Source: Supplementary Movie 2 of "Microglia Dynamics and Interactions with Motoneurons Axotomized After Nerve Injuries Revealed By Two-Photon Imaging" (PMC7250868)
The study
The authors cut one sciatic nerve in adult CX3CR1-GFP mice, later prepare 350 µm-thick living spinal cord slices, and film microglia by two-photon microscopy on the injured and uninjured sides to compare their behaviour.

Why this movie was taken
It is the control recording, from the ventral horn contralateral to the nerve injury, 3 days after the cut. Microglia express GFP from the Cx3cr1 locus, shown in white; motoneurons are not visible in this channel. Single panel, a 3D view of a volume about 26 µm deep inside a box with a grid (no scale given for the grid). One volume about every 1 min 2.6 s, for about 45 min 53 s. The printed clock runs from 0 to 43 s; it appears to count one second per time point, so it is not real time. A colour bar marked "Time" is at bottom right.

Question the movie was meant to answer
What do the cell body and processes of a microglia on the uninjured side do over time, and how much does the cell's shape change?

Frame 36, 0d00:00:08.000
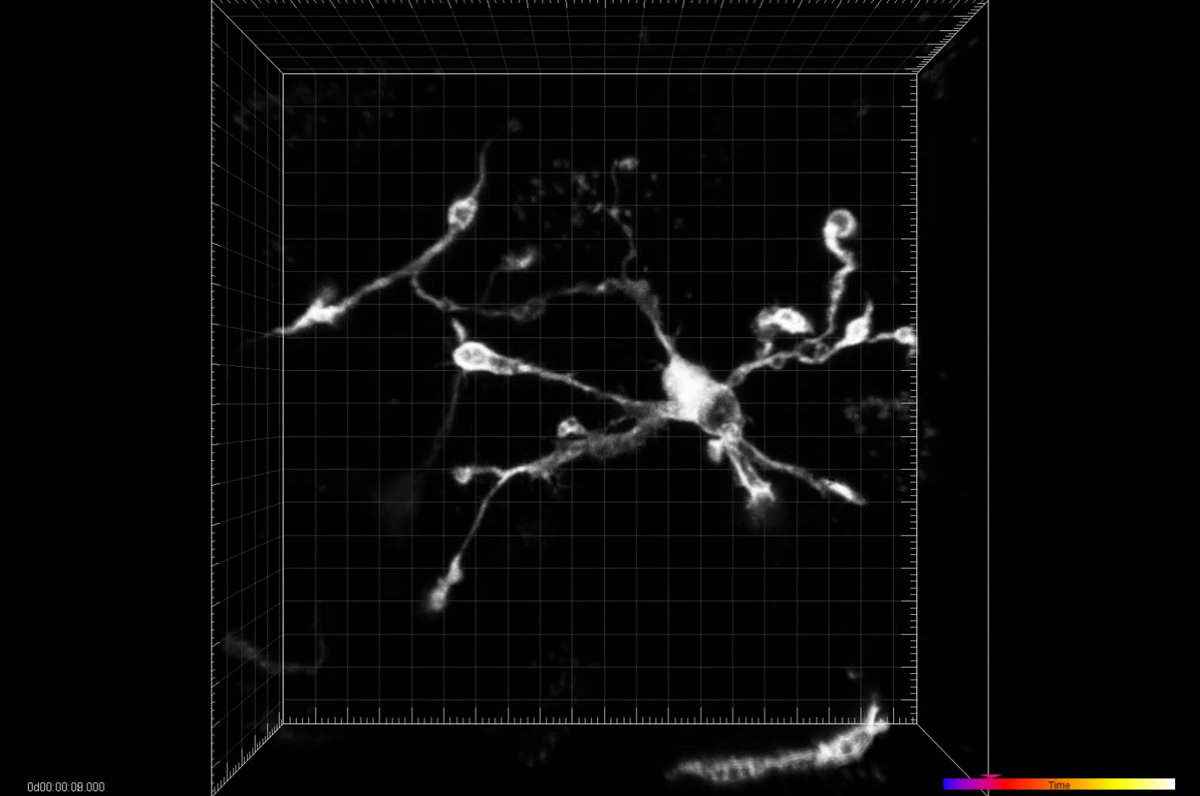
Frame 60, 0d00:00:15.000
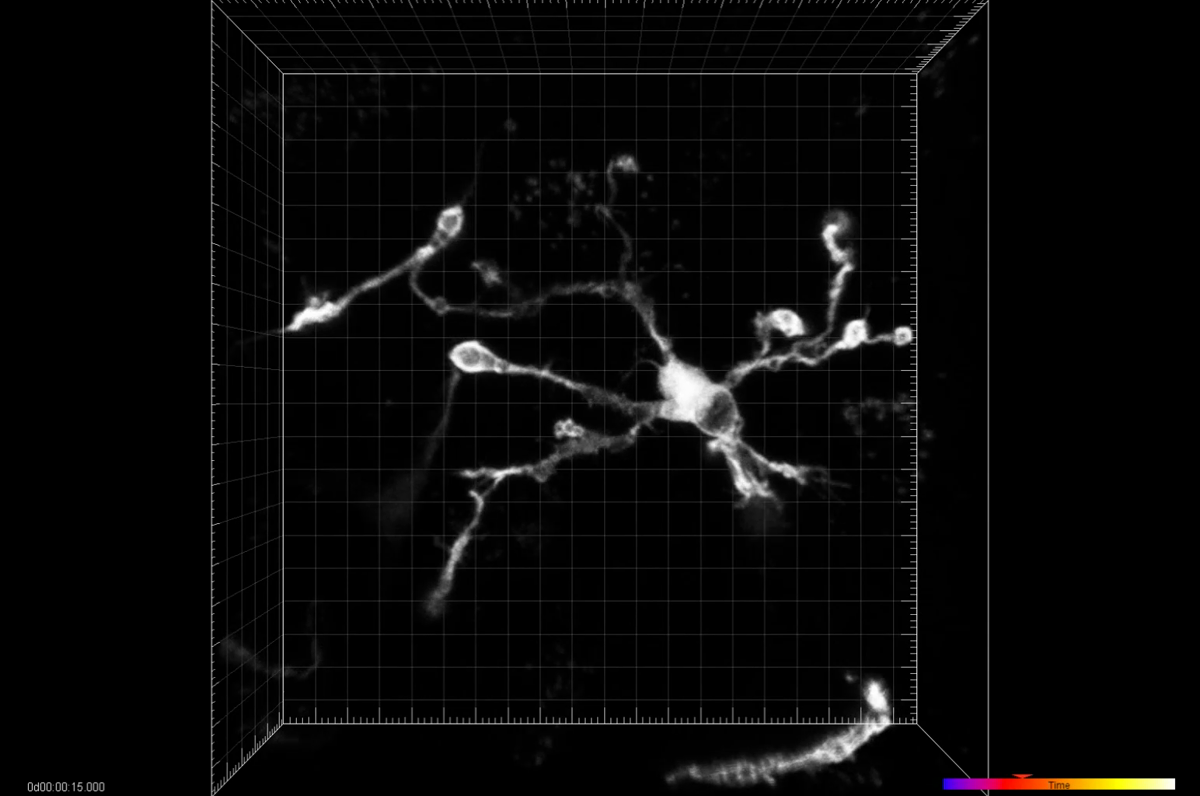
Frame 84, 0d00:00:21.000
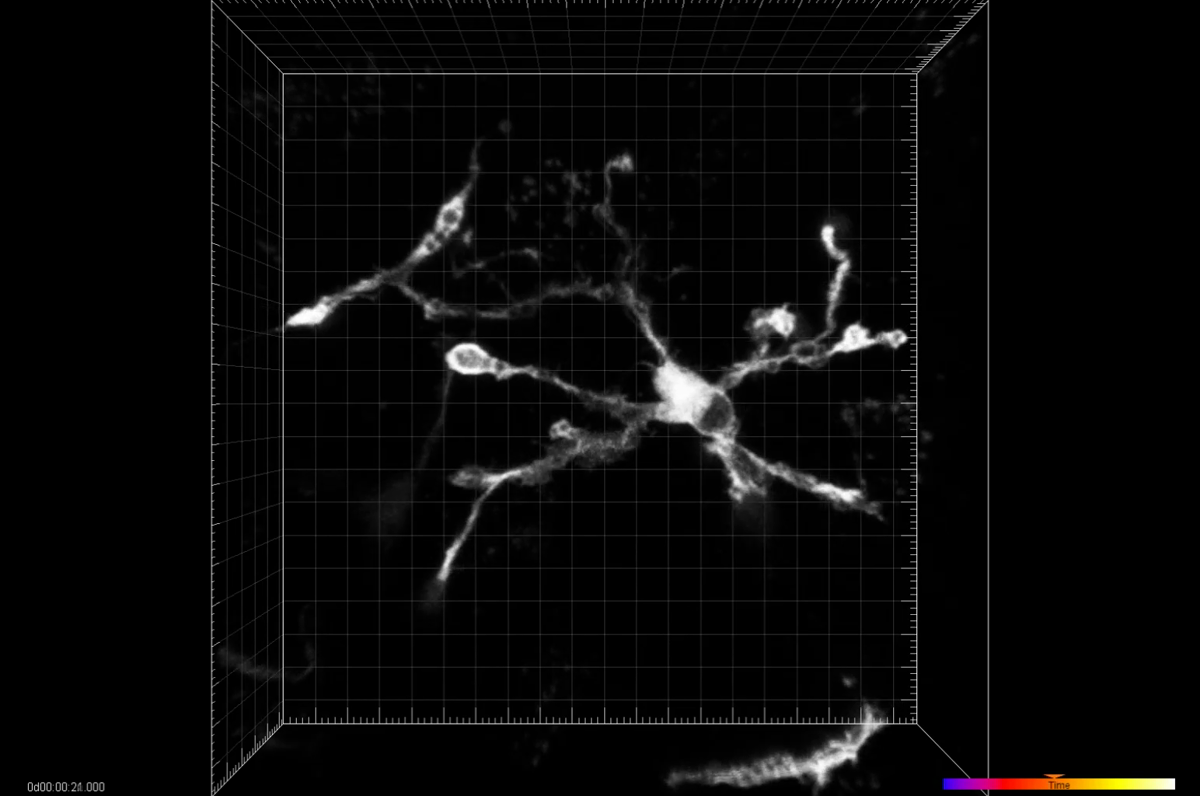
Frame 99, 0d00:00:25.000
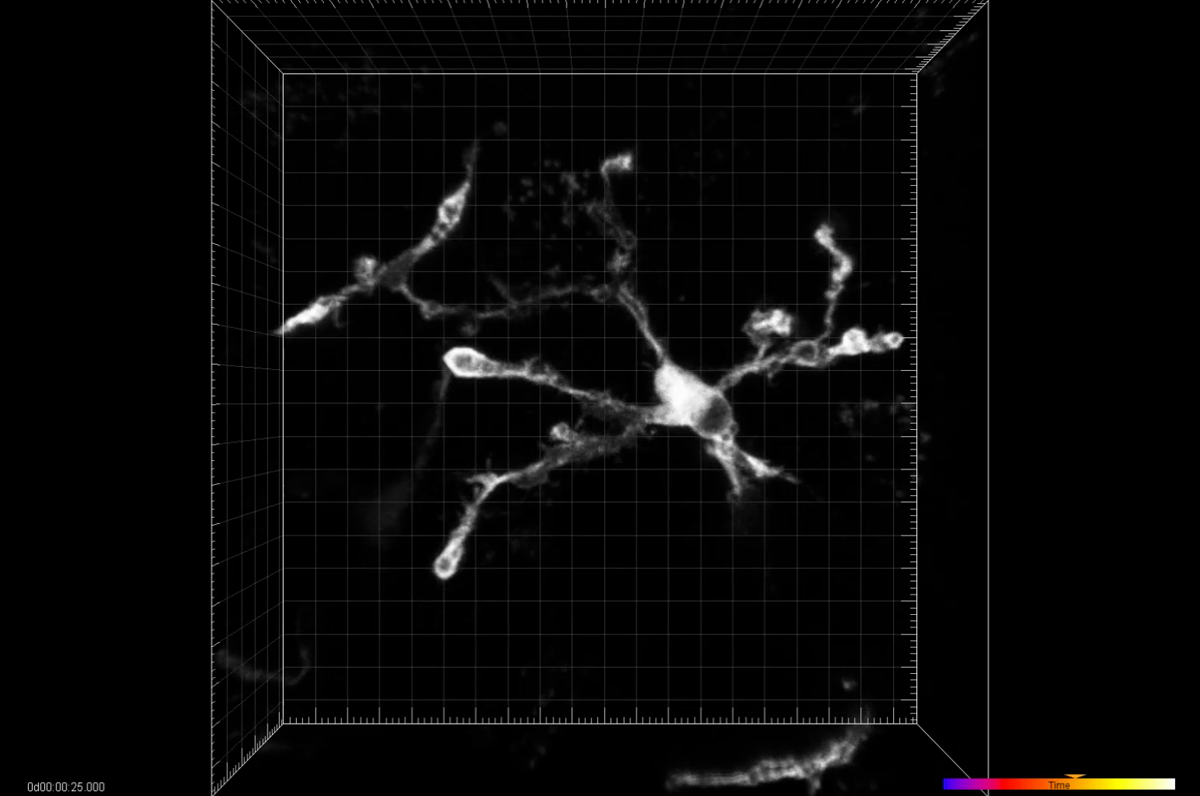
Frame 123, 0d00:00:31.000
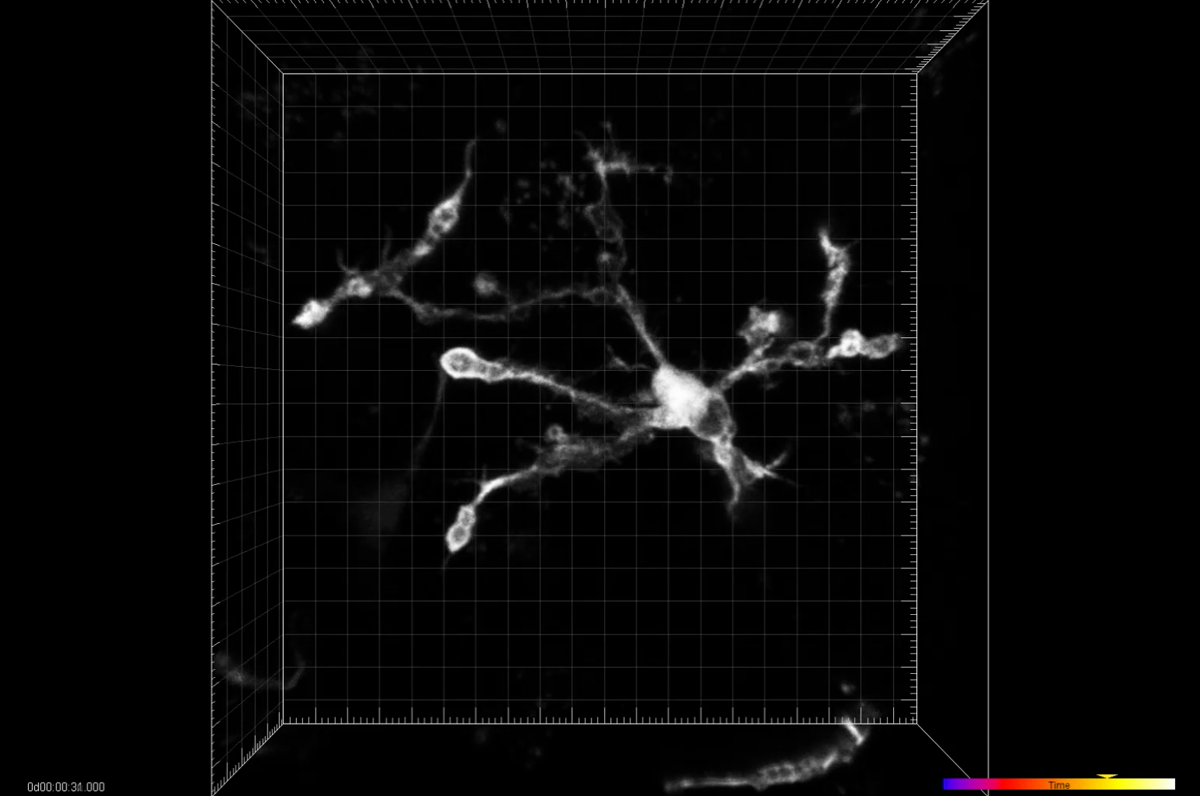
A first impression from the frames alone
A dense head comes just before fraying and collapse in each advance of the same process, with similar reach. Seen in frames: the process lengthens with a bright, dense head around frames 36, 49-54, 83-84 and 166-168. Each time the head is clubbed, frayed or splayed into filaments by the next sampled frames (39-44, 59-60, 88-93, 171). The first three advances follow nearly the same line and stop at similar, though not identical, distances. The gaps between advances seem to lengthen, but there are too few to call this a rhythm. Inference: cytoplasm filling the head may trigger the collapse, for example through contractility. Alternatively, the tip may meet the same invisible obstacle or target each time and let go. The notes report the repeats but not that the dense head predicts collapse.

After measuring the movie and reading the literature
Bright arm tip does not clearly predict collapse
One microglial arm reached out four times with a bright swollen tip, three times to nearly the same distance, but from its 12 brightest-tip moments the next step was forward 5 times and backward 7, too even to say that the bright tip foretells collapse.

Two tests that the claim needs could not be run: raw 3D positions of the tip, and any manipulation of contractility or label for neighbouring neurons. Everything below concerns one process of one control cell, seen in a bright projection near its display ceiling. Cause is untested.

What is seen: a slender arm below the cell body advances four times in about 45 minutes, each time with a bright head. After reducing 171 frames to 44 volumes and correcting slow drift of the cell body, tip maxima are 139, 144, 145 and 107 pixels. Three of four agree within 6-10 pixels at three thresholds, roughly 1 um; at the lowest threshold fine filaments carry the third further.

What is not shown is that the dense head predicts collapse. Fraying followed by collapse is clear in two of four events. After the first advance the compact head drew back and then moved forward 43 pixels. The fourth is cut off by the end of the movie. Of 12 volumes with the densest head, the next step was forward in five and backward in seven.

Some measurements favour the first reader. Six of ten large retractions began from a dense head, more than its share of volumes, though four of ten large advances did too. Head signal correlates with retraction two to three volumes later. But process length alone gives nearly the same correlation, and the part left after length is not significant at one, two or three volumes. A weak effect could be missed.

Some measurements count against my own reading. Head signal rises with length in this process (rho 0.75), yet three other tips gave -0.71, -0.42 and +0.88 from imperfect traces, and head signal is unrelated to the immediately preceding step. I therefore claim the pattern for this process only. In the lower-left branch a bead forms and disperses with a dim tip still visible, but partial shortening is not excluded. In Supplementary Movie 5, by eye, two of three dense heads on one process were not followed by prompt collapse and one was.

The best explanation is ordinary surveying motility, about 75% likely. A shared target behind the three similar end points is possible but equally a reused track or limited reach.

The source paper pictures this process with an arrowhead in Fig. 3c, says club endings form and dissolve with unknown significance, and shows a retracting tip turning spiky in Fig. 4e. Figs 1, 2 and 5-8 were not opened. Among other papers opened, PMC5783715 describes the same continual extension and retraction. What remains new is a small measurement, not a mechanism.

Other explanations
(1) Dense head triggers contraction and collapse: about 10%. For: 2 of 4 events here with fraying then collapse, 1 of 3 heads in Supp. 5, 6 of 10 large retractions starting from a dense head, raw lag correlation. Against: +36, +43 and +33 px steps from dense heads at t8, t11 and t19; null partial correlation. Needs actin or calcium reporter and myosin II inhibition; cannot be run.
(2) Tip meets the same invisible target or obstacle each time: about 10-15%, can coexist with the best explanation. For: 3 of 4 end points within about 1 um, lateral offsets -2, +4 and +7 px. Against: filaments go beyond the end point at t21-22; the fourth stops short on a curved path. A reused track or a limit on reach fits equally. Needs labelled motoneurons and synapses and 3D positions; cannot be run.
(3) Depth or display artefact: about 5% for the advances themselves, larger for absolute head density. The neighbouring lower fork does blur and dim (frames 17-37) but the target stays sharp and visibly frays. Whole-view signal fell to 0.63 while the soma stayed at 198-220; soma drift of 16-19 px was corrected. Needs raw z-stacks.
(4) Phagocytic cups: possible for splayed tips; the paper counts about 3 per 30 min in control cells; no cargo seen.

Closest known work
Nearest: PMC7250868 (source, opened): same cell and process, dynamic club endings, extension and retraction. What is left as new is only the measurement: 4 advances of one process, 3 with similar reach, and no clear prediction of collapse by head density.
PMC5783715 (opened, passages): continual process extension and retraction in slices and in vivo, dependent on THIK-1; no tip-density analysis in passages read.
PMC3026789 (opened, passages): resting microglial motility in retina; no bulb-collapse result in passages read.
PMC11208608 (opened, passages): slicing causes rapid process retraction, a possible confound.
PMC11604457 (opened, passages): time-dependent changes in slices; process speed and retraction, not tip heads.
PMC12782555 (opened, passages): surveying by reactive microglia in prion-infected slices; a different behaviour.
PMC4717304 (not opened, search abstract): processes periodically contact synapses.
The search covered titles and abstracts only, so absence of a match is weak evidence.

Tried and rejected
Head signal as predictor: lagged Spearman, then partial correlation given length with circular-shift null; nothing significant remained. With 38 autocorrelated volumes and one process, a weak or moderate effect would be missed.
Other tips in this cell: first lines were reversed or misplaced and were redone. Retraction steps of >=10 px starting from a top-quartile head: lower-left 2 of 6, left 1 of 5, upper-right no such steps. These are weak: the left trace includes the static box line, and the lower-left tip is dim. In the lower-left the threshold tip index fell from 151 to about 122-135 around the bead (t10-t15), so a partial retraction there is not excluded; by eye a dim blurred tip remains.
Values before t6 are contaminated by the neighbouring fork and left out of the tests.
Rhythm: only three gaps. Motoneuron contact: unlabelled. Identity of MOESM7: its clock runs to 15 min although the list gives 5 min for Supp. 6, so I cite it by file name.
No further test could be run: all 40 calls are used.

